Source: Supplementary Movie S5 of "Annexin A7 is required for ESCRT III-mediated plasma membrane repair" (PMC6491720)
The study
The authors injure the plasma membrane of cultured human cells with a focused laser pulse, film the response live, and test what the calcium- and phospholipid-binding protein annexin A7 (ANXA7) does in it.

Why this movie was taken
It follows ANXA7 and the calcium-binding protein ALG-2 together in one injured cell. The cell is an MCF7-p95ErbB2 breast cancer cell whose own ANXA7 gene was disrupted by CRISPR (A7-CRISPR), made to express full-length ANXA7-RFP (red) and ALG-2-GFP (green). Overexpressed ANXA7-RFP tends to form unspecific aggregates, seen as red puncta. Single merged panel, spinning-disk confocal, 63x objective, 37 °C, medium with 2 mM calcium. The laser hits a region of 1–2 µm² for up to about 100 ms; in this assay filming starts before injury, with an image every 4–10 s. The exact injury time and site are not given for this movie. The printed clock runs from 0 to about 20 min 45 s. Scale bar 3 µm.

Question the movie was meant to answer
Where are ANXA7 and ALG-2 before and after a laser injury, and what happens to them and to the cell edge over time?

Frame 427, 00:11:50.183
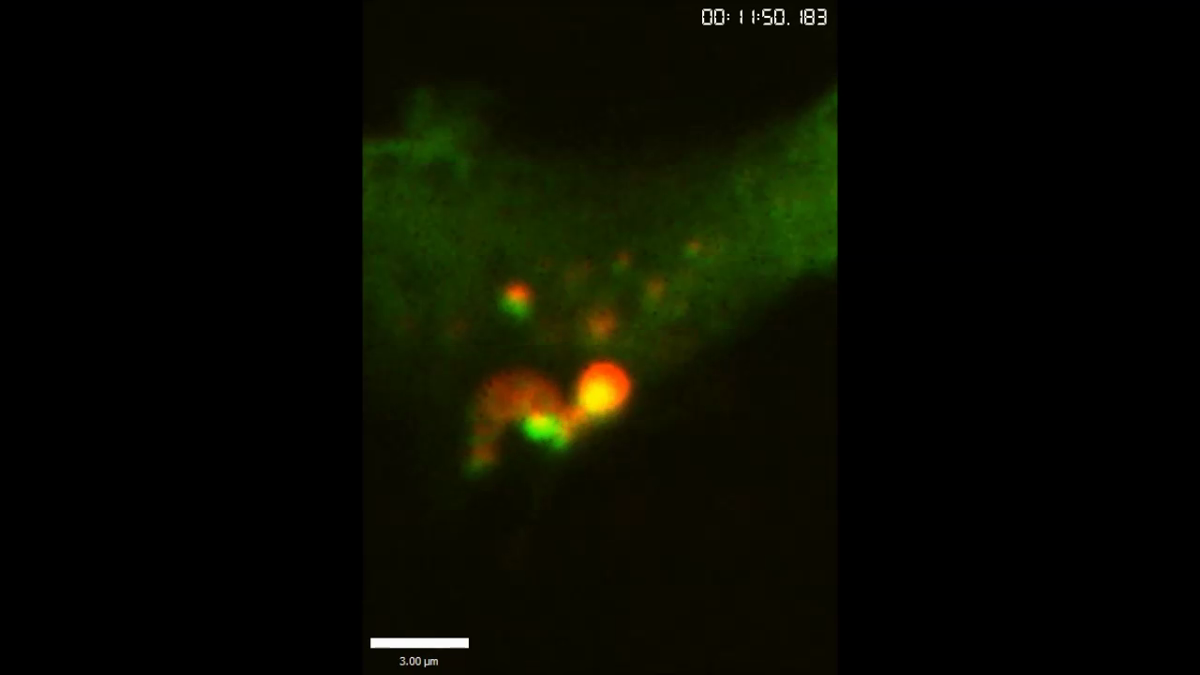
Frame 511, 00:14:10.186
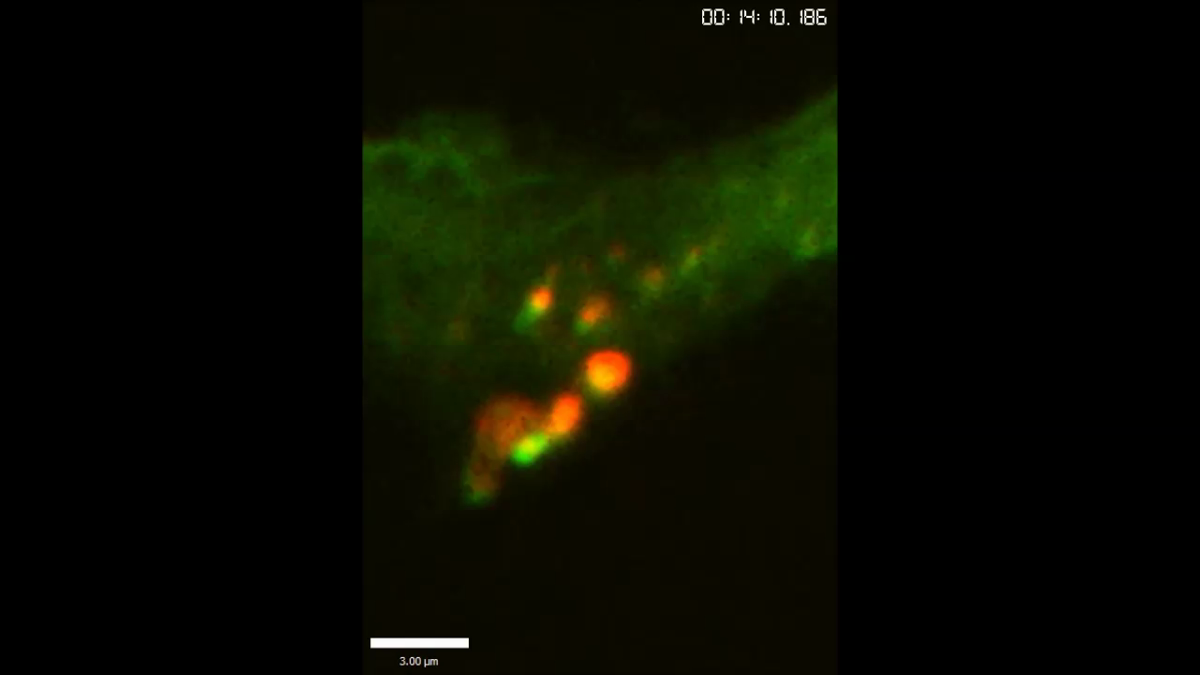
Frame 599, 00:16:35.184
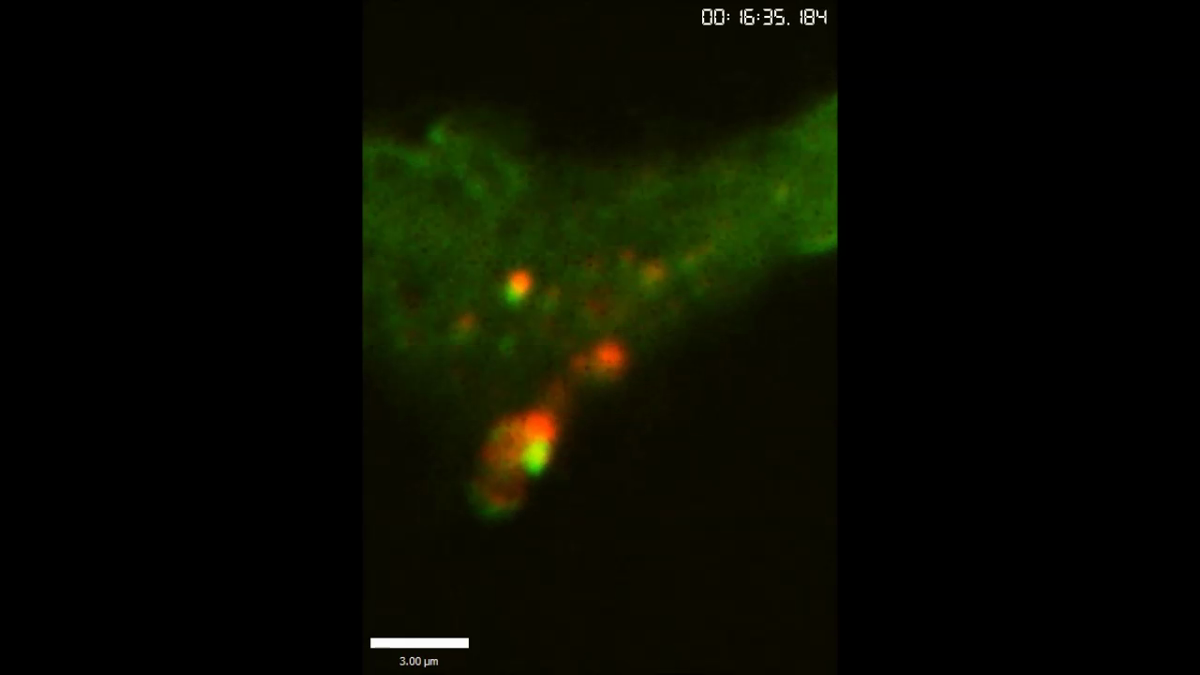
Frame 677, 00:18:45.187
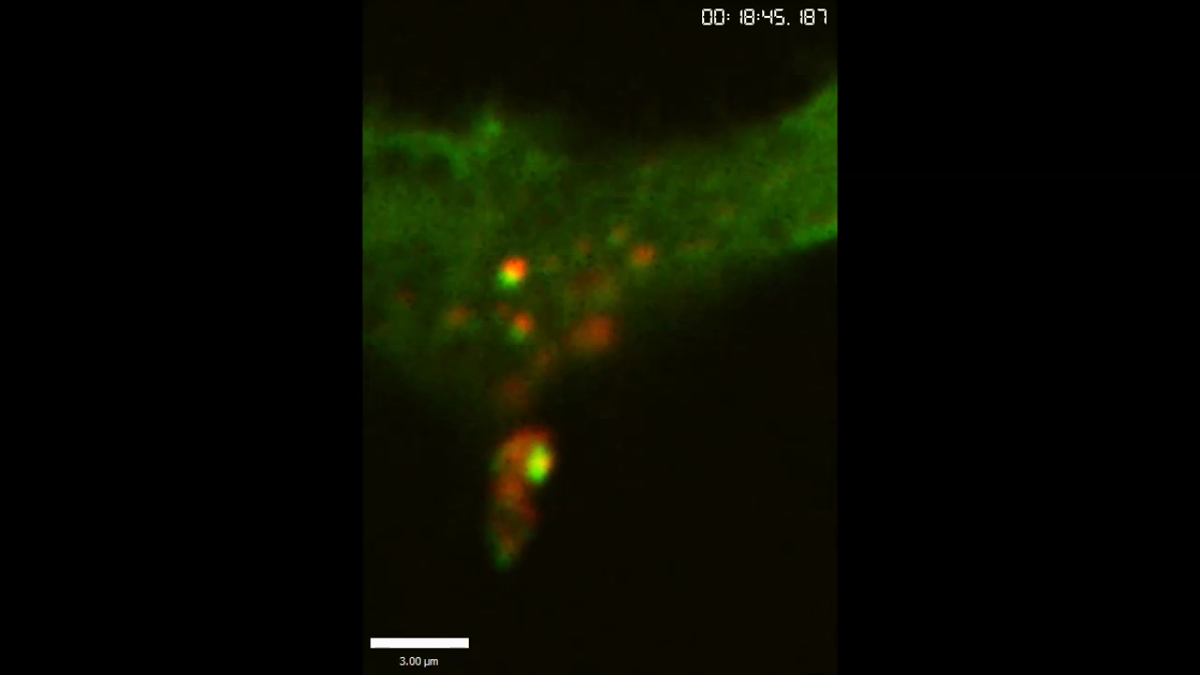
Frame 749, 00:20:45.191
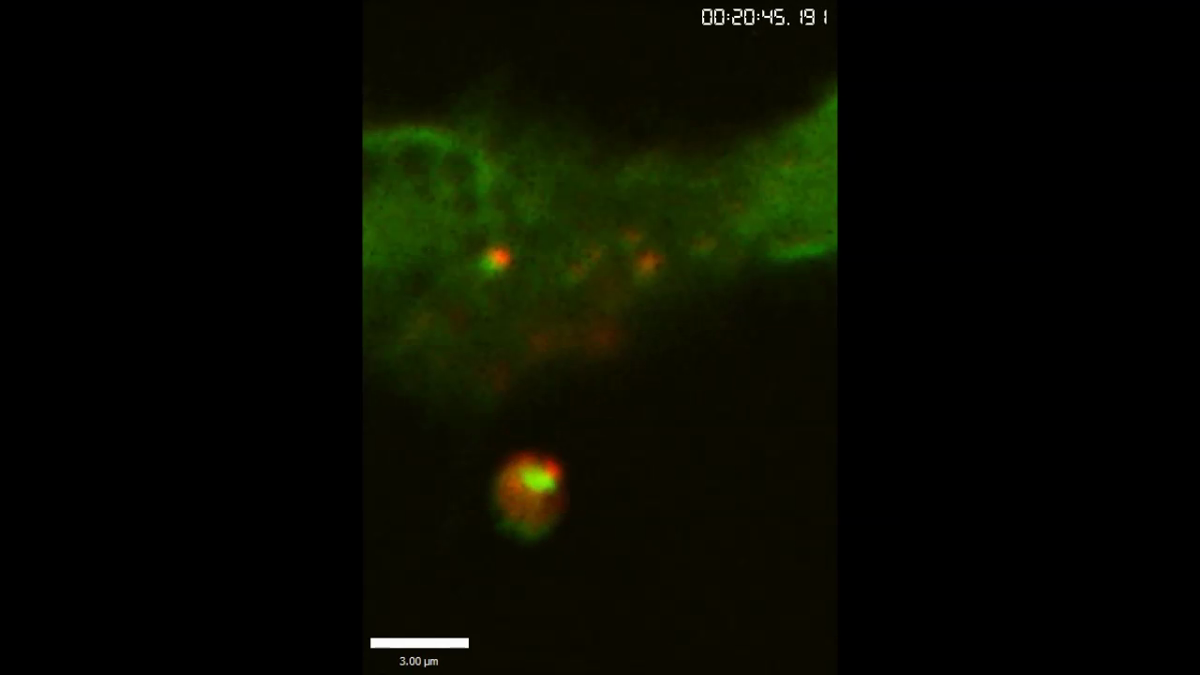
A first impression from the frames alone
Bodies that keep ALG-2 leave the margin; the ANXA7 sphere that loses ALG-2 stays and disperses. Seen: by about 11:50 two neighbouring bodies differ in composition. The small ALG-2-rich body keeps its signal, ends inside the excluded package, and is still bright at 20:45. The sphere, much richer in ANXA7, loses ALG-2 from about 11:05, stays on the cell side and fades to a haze by about 20:00. The notes treat the uncoupling and the exclusion separately; the link between composition and fate is new. Known: ALG-2 can recruit ALIX and ESCRT-III, which can cut membrane outward. Inference: retained ALG-2, rather than ANXA7 amount, may mark which wound material is excluded. Alternatively, the excluded package is leaky and so retains ALG-2 simply because it sees medium calcium. There is only one cell and one pair of bodies, and display saturation hides ANXA7 changes.

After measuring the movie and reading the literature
No shown link between ALG-2 and expulsion
In one laser-wounded cell a small body rich in the repair protein ALG-2 is thrown out while one neighbouring sphere stays and fades, but this single pair, with clipped images and sibling movies that do not repeat it, does not show that ALG-2 decides what leaves.

The test this claim needs, many wound bodies followed to their fate in unsaturated z-stacks, cannot be run: there is one cell and one pair of bodies, and no calcium, membrane or ESCRT reporter.

After a wound, a cell gathers damaged membrane with annexins, recruits ESCRT machinery through ALG-2 and sheds the damaged part. The first reader asked whether ALG-2 that stays on a body marks it for removal.

What is seen, in 1 of 1 pair: a dense ALG-2 body remains bright to 20:45 inside the expelled package, while a large ANXA7 sphere stays by the cell, its green falls from 226 to 20 and it turns to haze. Relative to ANXA7, the package is richer in ALG-2 than the sphere (0.66 against 0.31 at frame 599). That fits the reader's idea, and I report it against my own reading.

Three things weaken the contrast. The colours are offset by about 8 by 5 pixels; aligned, the ALG-2 body carries ANXA7 and touches the arch. The sphere's red is clipped until ~15.7 min while its bright area shrinks from 2016 to 548 pixels, so ANXA7 was probably being lost too; the unclipped-edge ratio falls only from 0.46 to 0.31, and later both proteins fall together. And the dense body holds just 30-42% of the package's green: most of the package is the arch, at ratio 0.46-0.64, which left as well.

The rule was not repeated in 0 of 3 further movies. In Movie 4 the retained cluster lost ALG-2, but no ALG-2-rich body was seen leaving. In Movie 3 most segmented objects outside were poorer in ALG-2 than the stub that stayed (7 of 11 to 11 of 13 per frame), though some were richer. One punctum kept ALG-2 inside the main cell, but may be an inert aggregate.

My inference, at about even odds, is that attachment decided fate: the dense body left because it was joined to the arch, and the sphere broke down in the cell as calcium fell. Calcium-dependent membrane binding of ALG-2 is known (abstracts). Why the dense body kept ALG-2 is open: a leaky package or a slowly exchanging deposit would both do.

The source paper shows this cell in Fig. 4a and plots both proteins falling inside and persisting outside in Fig. 4b,c; its model puts ALG-2 in shed vesicles and leaves some inside. A later study recovers ALG-2 and ANXA7 from medium of damaged cells. What remains new is one pair of bodies with different ALG-2 histories: a modest lead, not evidence for sorting.

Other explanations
R1. Retained ALG-2 marks material for exclusion: about 12%. For: 1 of 1 pair fits, by dense body and by package ratio, and the bead that lost green stayed. Against: most Movie 3 objects are ALG-2-poorer than the stub, and the one tracked punctum kept ALG-2 inside. That punctum may be an inert aggregate and is a weak test. The needed test, many bodies tracked to their fate in unsaturated z-stacks, cannot be run here.
R2. Leaky package in 2 mM calcium keeps ALG-2 bound: about 18%; compatible with the best explanation. For: ALG-2 binding is calcium-dependent (abstracts); PMC11398502 reports more impermeant-inhibitor access in larger shed vesicles. Against: the arch in the same package has much less ALG-2 than the dense body, so calcium access alone is not enough. Needs a calcium or permeability reporter.
R3. Mostly display clipping plus the sphere leaving focus: about 20%. For: clipping and joint decline. Against: sharp punctum, edge G/R down a third. Needs raw z-stacks.
R4. The dense body is a deposit that exchanges ALG-2 slowly: not separable from R2; needs FRAP.

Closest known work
Nearest: PMC6491720 (source, opened in passages, figures viewed): same cell, plots both proteins inside and outside; differs in not comparing individual bodies. PMC13374510 (opened in passages): ALG-2 cluster protrudes at laser wounds; ANXA7/ANXA11 protrusions with CHMP2B at their base; ANXA7, ANXA11, ALIX, ALG-2 recovered from medium after toxin; no ratio against fate. PMC11398502 (opened in passages): annexin A2 scab shed as vesicles after calpain cleavage; no ALG-2. PMC13486606 (opened in passages): sorcin-ANXA11-ALIX in shedding. PMC6802926 (opened in passages): review. PMC10907313 and PMC9436306: abstracts only. Left as new: one pair of bodies in one cell with different ALG-2 histories.

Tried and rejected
Colour change as pure channel misregistration: rejected, the sphere's green falls after alignment. Whole-field defocus: not supported, one punctum stays sharp. Green bleaching: not supported, in-cell green rises 38 to 53. Sphere ANXA7 moving into the package as main sink: not seen, package red falls ~580,000 to ~400,000. Movie 4's extracellular red body as a shed ALG-2-poor body: not used, origin not visible. Sphere sums before 595: not used, clipping and neighbours. My first argument that the sphere was 'richer in ALG-2' than the arch at 11:50: withdrawn as a ratio claim; true only for absolute green.

